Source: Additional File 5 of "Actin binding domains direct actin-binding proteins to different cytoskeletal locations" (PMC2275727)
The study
The authors tag two actin cross-linking proteins, filamin and α-actinin, or only their actin-binding domains, with fluorescent proteins and film where they are in living Dictyostelium discoideum amoebae, both unpolarized and during chemotaxis.

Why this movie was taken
Most of the other movies show one probe at a time; here both full-length proteins are imaged together in the same cell. An AX2 (wild-type background) cell, starved so that it responds to cAMP, is filmed during chemotaxis to cAMP; the text says under agarose. Red is filamin fused to mRFP; green is α-actinin fused to GFP. (The caption heading swaps the tags, but its body, the text and the methods agree on this assignment.) Single merged panel of two simultaneously recorded confocal channels, 101 frames, 512 by 512 pixels. No clock or scale bar is seen in the frames supplied; the methods give 5–8 s between images for live imaging in general, not specifically for this movie.

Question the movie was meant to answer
Where is each of the two proteins in a living cell as it moves and changes shape, and how do their distributions compare over time?

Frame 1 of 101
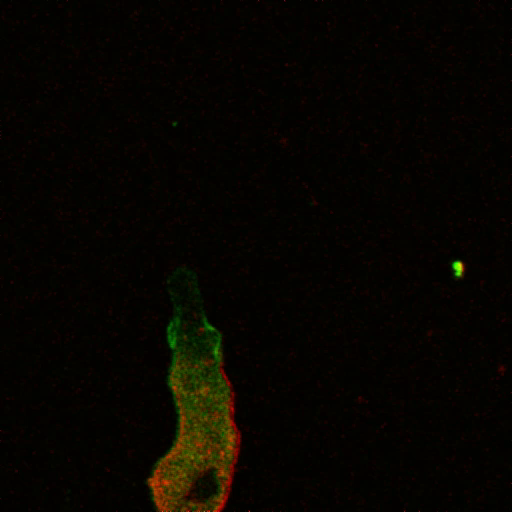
A starved Dictyostelium amoeba senses cAMP through G-protein-coupled receptors and crawls up the gradient by polymerizing actin at its front, while myosin II contracts the cortex at the sides and rear. Cross-linkers turn those filaments into a load-bearing gel. α-Actinin is an antiparallel rod-shaped dimer whose actin binding is inhibited by calcium; filamin is a flexible dimer that can join filaments at wide angles. Because their actin-binding domains are related, this movie asks whether they share the same actin or divide it between them as the cell moves.

The cell is already elongated and polarized, with a narrow, faint protrusion at one end that is probably the leading pseudopod, though movement is not yet shown. α-Actinin outlines this protrusion weakly and concentrates in cortical patches on both shoulders at its base, perhaps where earlier protrusions are being stabilized or withdrawn. Filamin is almost absent there and becomes prominent farther back, in the cell body and along its cortex. The two channels are slightly offset sideways, which makes filamin seem to rim one flank only; allowing for that, it lines both flanks about equally. Both proteins also fill the cytoplasm, presumably as a largely unbound pool, and are excluded from a rear compartment, either a vacuole or the nucleus. The extreme tail lies outside the field.

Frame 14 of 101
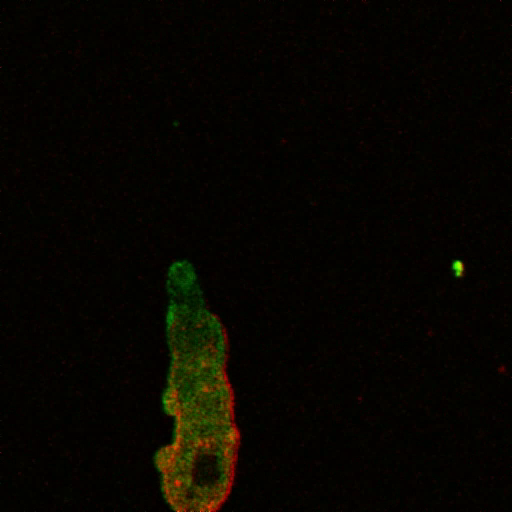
The cell hardly advances its leading pseudopod here but remodels the cortex behind it. α-Actinin leaves the hind part of both shoulders, though on one side it returns, stronger, at the pseudopod base, while filamin creeps forward over both shoulders. Cortex first rich in α-actinin therefore seems to gain filamin as it ages. From about frame 9 α-actinin brightens throughout the stalled pseudopod tip, more than doubling by the end, while filamin there stays almost at background. Cytoplasm filling a thin lobe should have brought both proteins, so new cross-linked actin that excludes filamin is more likely.

One flank puts out two rounded bulges, near the rear at frame 6 and farther forward at frame 12. Each reaches nearly full size within a single frame interval and then stops, and a filamin-rich line stays across its base. Abrupt expansion that leaves the old cortex behind is how blebs are distinguished from pseudopods (PMC7007555), so myosin-driven pressure probably pushed membrane off the cortex. α-Actinin marks the outer edge of the new forward bulge, whereas the rear bulge's edge soon carries filamin too once the offset is allowed for. The rear compartment shifts forward and the body straightens, consistent with rear contraction.

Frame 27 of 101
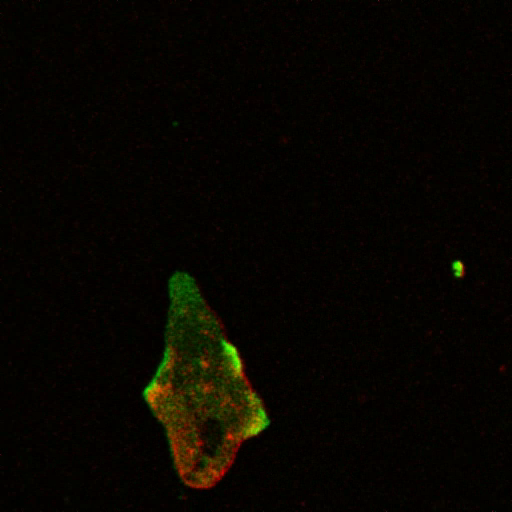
The cell stops advancing and spreads sideways: the front pseudopod stalls while α-actinin keeps accumulating in it until about frame 22, then shortens slightly, and the rear retracts fully into view. One filamin-lined flank swells outward abruptly at frame 15, leaving filamin as a line inside; α-actinin builds a long arc along the new edge, then concentrates in a forward patch and a pointed rear corner. The jump suggests a bleb that is then reinforced by cross-linked actin. On the opposite side the rear bulge flattens, while the forward one becomes an α-actinin-capped lateral projection with filamin at its base. Its steady growth over about ten frames suggests an actin-driven side pseudopod, so "bleb" may describe only its beginning.

α-Actinin also forms the outer edge of the rear corner, where the channel offset would favour filamin, so the separation is partly real. Within a few frames the arc carries both proteins, so cortex lined by filamin can become a site of α-actinin recruitment, probably by new actin assembly outside the old cortex. Filamin still lines the contracting rear, and two filamin spots mid-cell stay fixed as the body moves, so they may be anchored at the substrate.

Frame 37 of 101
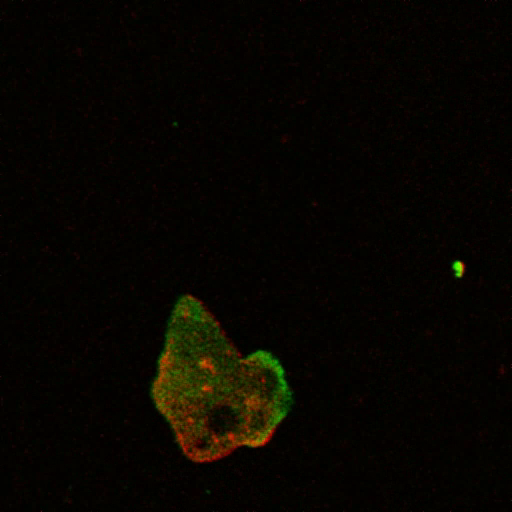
The cell abandons its old front and opens a new one on the flank. The pointed rear corner first sprouts small bulges, which merge into a broad pseudopod with α-actinin along its outer edge. The channel offset would put filamin outermost here, so this segregation is real. Faint cytoplasm sometimes extends beyond the α-actinin band, so pressure may push membrane ahead before cross-linked actin rebuilds beneath it.

Elsewhere α-actinin fades and filamin remains or becomes more prominent: in the forward flank patch, then in the opposite projection, which rounds off, and last in the rear corner of the new lobe. Three sites sharing this order strengthen the idea that α-actinin marks young or active cortex and filamin persists in older, retracting cortex. The opposite projection's "sustained growth" has proved temporary.

The former leading pseudopod shortens and broadens, and filamin now reaches its tip, as in a rear. The tail keeps retracting, probably supplying cytoplasm to the new lobe, while the two mid-cell filamin spots stay fixed.

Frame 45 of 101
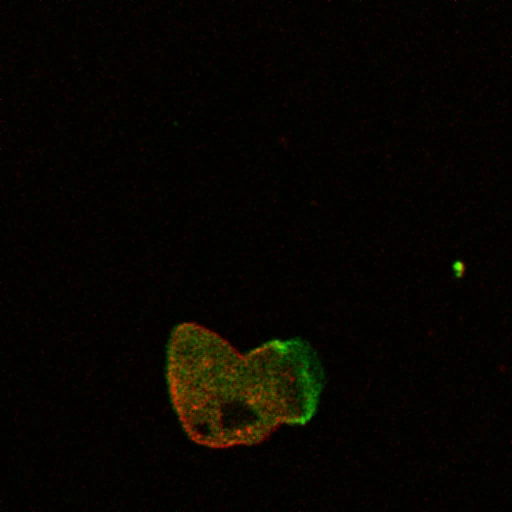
The cell commits to the flank pseudopod as its new front and turns its former axis into a rear. The pseudopod widens into a broad lobe filled by α-actinin and nearly free of filamin, so the two cross-linkers now occupy front and rear domains. The channel offset would push filamin outward here, so its absence is real.

The front advances unevenly. Faint α-actinin extends beyond a bright arc, the arc gives way to a diffuse band, and a new arc forms farther out, again with a fainter margin ahead. Cross-linked actin probably rebuilds repeatedly behind advancing membrane. α-Actinin is also strong at both lobe corners, with filamin lining the neck just behind, consistent with maturing cortex.

The former front retracts and the opposite projection smooths away beneath a nearly continuous filamin rim, probably contractile cortex, as the dark compartment shifts toward the new lobe. One mid-cell filamin spot vanishes at frame 42 after holding its place since about frame 14; the other dims but stays put. Both fit temporary anchorage at the substrate, where Dictyostelium is known to form foci that stay stationary as the cell moves (PMC9197732).

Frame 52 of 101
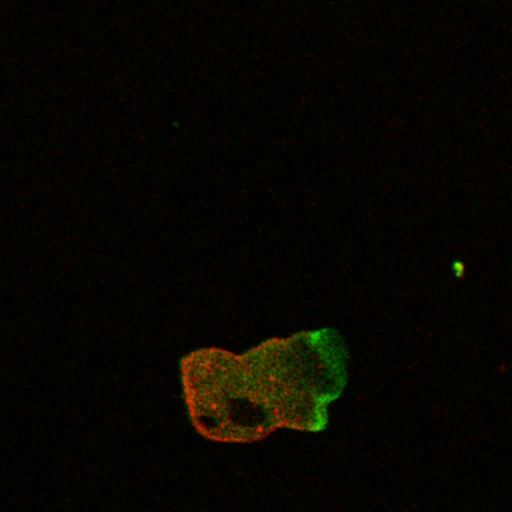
The new front keeps advancing but splits, because its edge stalls in the middle while the two sides move on. The notch stays in place for about four frames and then creeps forward again, so it reflects lagging protrusion rather than retraction. The larger lobe, filled by a broad α-actinin band, gains somewhat more ground overall, but by the end the smaller one advances at the same pace. α-Actinin is strong in the smaller lobe and also along the stalled notch, so enrichment alone does not predict fast protrusion. The two pseudopods may be competing, with neither yet clearly favoured.

The shoulder of the larger lobe gives the clearest handover so far. Its α-actinin patch stays put as the front moves past, then overlaps with filamin, and ends as filamin-rich rim while α-actinin builds at a new corner farther forward. This supports maturation of cortex in place, probably by turnover of cross-linkers or of the actin itself.

The former front shortens and rounds under its filamin rim, consistent with rear contraction. One earlier mid-cell filamin spot persists dimly almost in place until about frame 50, and newer spots also hold position for several frames while the body moves on, which supports temporary substrate anchorage.

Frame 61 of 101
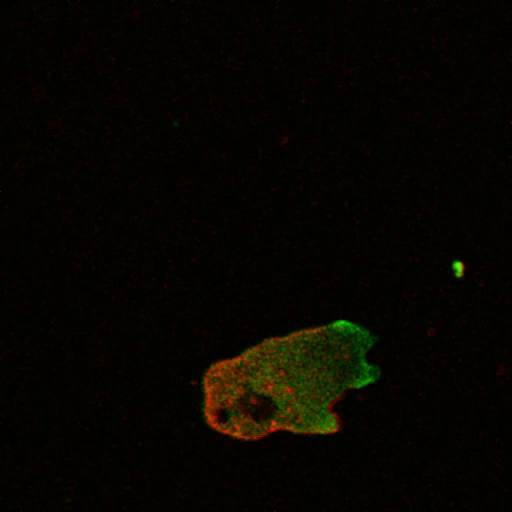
The cell resolves the competition between its two front lobes, then splits the winning lobe again. The smaller lobe keeps advancing, only a little slower than the larger, and then stops abruptly at about frame 57. α-Actinin condenses into a bright tip cap as it stops, then halves within about three frames, while filamin nearly doubles along the tip and becomes visible in the notch. The channel offset exaggerates this rim, but the same edge was dominated by α-actinin before, so the change is real. It repeats the handover seen at the shoulder, and suggests that α-actinin can peak in cross-linked actin that is compacting or stalling, not only in advancing fronts.

The larger lobe keeps advancing. Its broad α-actinin band becomes a narrower arc, then its margin indents while two α-actinin-rich prongs push on. Tip splitting therefore recurs, probably giving the cell new directions to choose between.

The former front retracts and narrows, and its waist smooths into the body, consistent with filamin-lined contractile cortex driving the rear forward.

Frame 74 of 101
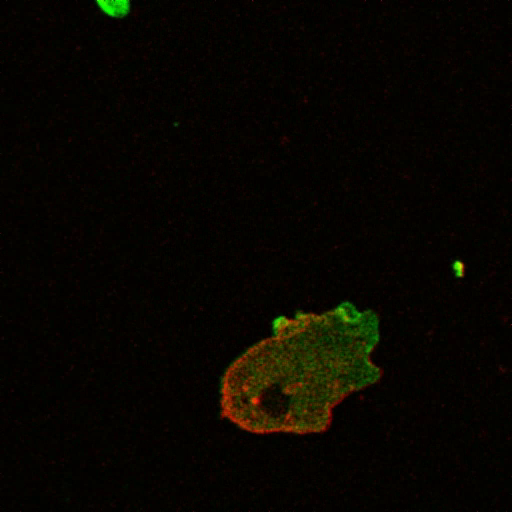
The cell stops gaining ground ahead and turns toward its flank. The two prongs compete as the earlier lobes did: one broadens and extends sideways with strong α-actinin, while the other stalls, loses α-actinin and gains a filamin rim at its tip and in the notch. The older small lobe flattens into the body. The rear keeps retracting and rounding under filamin, probably pushing cytoplasm forward.

At frame 67 a small bulge appears on the filamin-lined flank behind the winning prong, and others join it at frames 68, 70 and 73. Each jumps out within a single frame interval and then stays. α-Actinin marks their outer edges while a filamin line crosses their bases, too far inside to be channel offset. This favours blebbing, with filamin staying on old cortex and α-actinin joining new cortex; under agarose, Dictyostelium is known to prefer blebs (PMC7007555). Filamin then reaches part of the outer edge.

The small rear compartment collapses within about two frames around frame 67, and a much smaller one appears nearby by frame 73. This looks like a contractile vacuole discharging and perhaps refilling; in migrating cells it sits at the rear (PMC9344532). A second, α-actinin-bright cell enters the field.

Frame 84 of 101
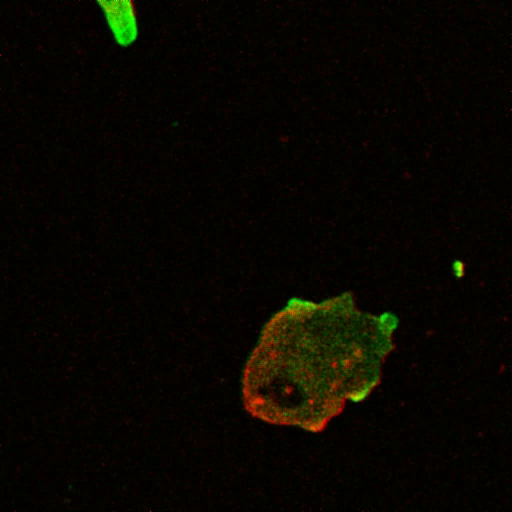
The cell stops favouring one front and protrudes at several sites while its rear keeps retracting, so it becomes rounder. The notch between the prongs fills within one frame interval, at frame 76, and the old notch edge remains for about two frames as a line inside a new α-actinin arc. The prongs therefore merge by a sudden, bleb-like jump of the membrane; the new edge then advances more steadily. The arc condenses into a corner and finally a small, rimmed knob, possibly another bleb.

On the flank, the bulges merge into a broader, α-actinin-edged swelling. The filamin line at their bases fades, consistent with old cortex disassembling beneath new cortex. By the end the rear part of the swelling is lined by filamin and α-actinin has gathered into a cap at its forward end. Nearby, a pointed projection loses α-actinin and gains a filamin margin as it stalls. On the opposite, filamin-lined flank, a fresh α-actinin patch appears and bulges outward, showing again that filamin-rich cortex can become protrusive.

Two filamin spots near the rear stay almost fixed while the dark compartment moves forward past one, again consistent with temporary substrate anchorage. The second cell continues inward, its blunt end filled with α-actinin and nearly free of filamin.

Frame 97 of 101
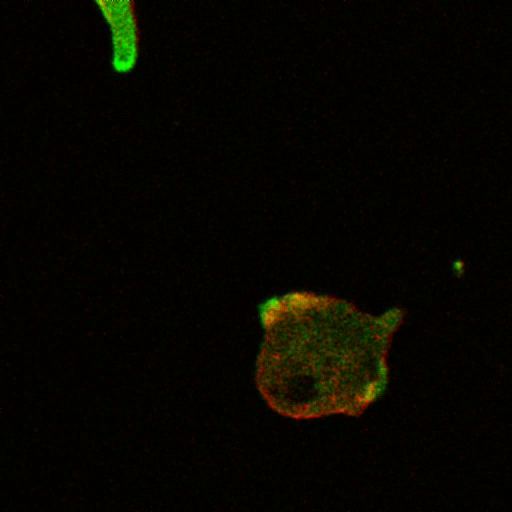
The cell still has no dominant front and stays nearly in place, rounding further as its filamin-lined rear retracts and its protrusions take turns. The former front's knob extends and brightens with α-actinin until frame 90, tapering to a point, which makes a simple bleb less likely. A drop in its signal at the next frame coincides with a focus shift, but afterwards it stops, shortens and goes on losing α-actinin, while filamin edges it, though offset exaggerates that rim.

On the flank that had swollen, the α-actinin cap divides into knobs. Filamin rises there well before the focus shift, overlaps with α-actinin and finally exceeds it, while α-actinin builds a fresh protrusion just behind. This again suggests in-place maturation. On the opposite flank, the old patch shrinks to a mixed corner and a new α-actinin-edged swelling forms just ahead, with mixed cortex inside it, against the offset.

The internal filamin spots mostly vanish at frame 91 along with specks outside the cell, so the focus shift explains their loss and says nothing about whether they were anchored. The second cell slows to about a third of its earlier speed while keeping an α-actinin-rich, nearly filamin-free tip.

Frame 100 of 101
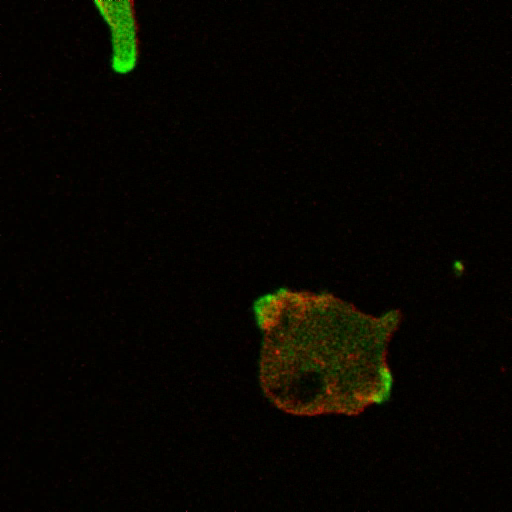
The cell strengthens two competing protrusions on opposite flanks and still selects no dominant front. On the right-hand flank of the former axis, the young swelling extends slightly as α-actinin builds steadily along its outer edge. The mixed cortex inside loses α-actinin and is left relatively filamin-rich. Because the channel offset would favour filamin at this outer edge, the layering is real. It fits new cross-linked actin assembling beneath advancing membrane while older cortex behind it matures.

The fresh protrusion on the long filamin-lined flank also widens, with an α-actinin margin outside mixed cortex, though offset exaggerates the separation there. The older patch just ahead keeps losing α-actinin while filamin persists, extending the earlier handover in place.

The pointed knob shortens slightly under its filamin margin, and the rear draws in a little, possibly supplying cytoplasm to both protrusions. One internal filamin spot becomes clear and stays nearly fixed, too briefly to establish anchorage. The second cell barely advances, yet its tip remains rich in α-actinin, so enrichment again does not require fast protrusion.

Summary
A chemotaxing Dictyostelium cell extends actin-rich protrusions while its contractile cortex withdraws the rear; cross-linkers hold both networks together. Over 100 imaged frames (the last is blank; roughly 8–13 min if the general 5–8 s interval applies) this cell repeatedly changes which cortex is protruding. At frame 1 it is elongated, with α-actinin around the pseudopod and its shoulders and filamin behind, along both flanks. By frame 37 the old front is shortening and a flank pseudopod has opened. By frame 45 the former axis is becoming a rear, giving a front filled with α-actinin and a filamin-lined rear (frame 52). This front splits, one lobe stops while the other goes on, and the winner splits again (frames 52–61). From about frame 67 abrupt flank bulges join in, and by frame 84 several small protrusions compete while the rear retracts. The cell ends rounded, with two α-actinin-rich protrusions on opposite flanks and no dominant front (frame 100). The gradient is not visible, so these turns cannot be tied to cAMP direction.

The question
The movie answers this partly: clearly for the overall pattern, less so for fine layering and mechanism. α-Actinin concentrates in new or active protrusions, filamin in the rear, along the flanks and behind protrusions. Frame 52 shows this best, and frames 37 and 100 support it on an edge where the channel offset would favour filamin outermost. GFP-filamin imaged alone in the same study is likewise missing from leading lamellae, so the tags do not explain it. The separation is dynamic: filamin reaches former fronts (frames 37–52), while α-actinin returns to filamin-lined flanks (frames 15–27 and 84). The proteins overlap during transitions and in the cytoplasm. Channel offset blurs thin rims, focus shifts at frame 91, expression may differ between cells, and without an actin marker or volume control, enrichment cannot be separated from actin density or cell thickness.

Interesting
1. α-Actinin-rich cortex becomes filamin-rich almost in place (shoulder, frames 45–52; flank cap, frames 84–100). This could reflect cross-linker exchange or replacement of the actin itself. I am fairly sure of the order, unsure of the mechanism. An actin marker with photobleaching of each protein, and each imaged in cells lacking the other, would test it.

2. Several bulges jump out within one frame interval, leaving a line of old cortex, usually filamin-rich, inside a new α-actinin edge (frames 6, 12, 15, 67–73, 76). This matches known bleb behaviour (PMC7007555), and I am fairly sure of it for the abrupt bulges, not for the slower lobes. Fast imaging of membrane and actin, with myosin II or Arp2/3 inhibited, could separate blebs from pseudopods.

3. α-Actinin can peak where protrusion stops: it rises more than threefold in the stalled first pseudopod without filamin (frames 8–22), caps a stopping lobe (frames 55–58), and stays strong in the second cell's slowed tip (frames 91–100). It may stabilize or compact actin rather than drive advance. This is tentative, since thickness could contribute. Edge-speed measurements against α-actinin/actin ratios, including in α-actinin-null cells, would test it.

4. Filamin spots stay fixed while the body moves over them, one for nearly 30 frames (frames 14–41). They may be ventral adhesion foci, which are known to be stationary (PMC9197732). Imaging them with talin or paxillin at the substrate would test this.

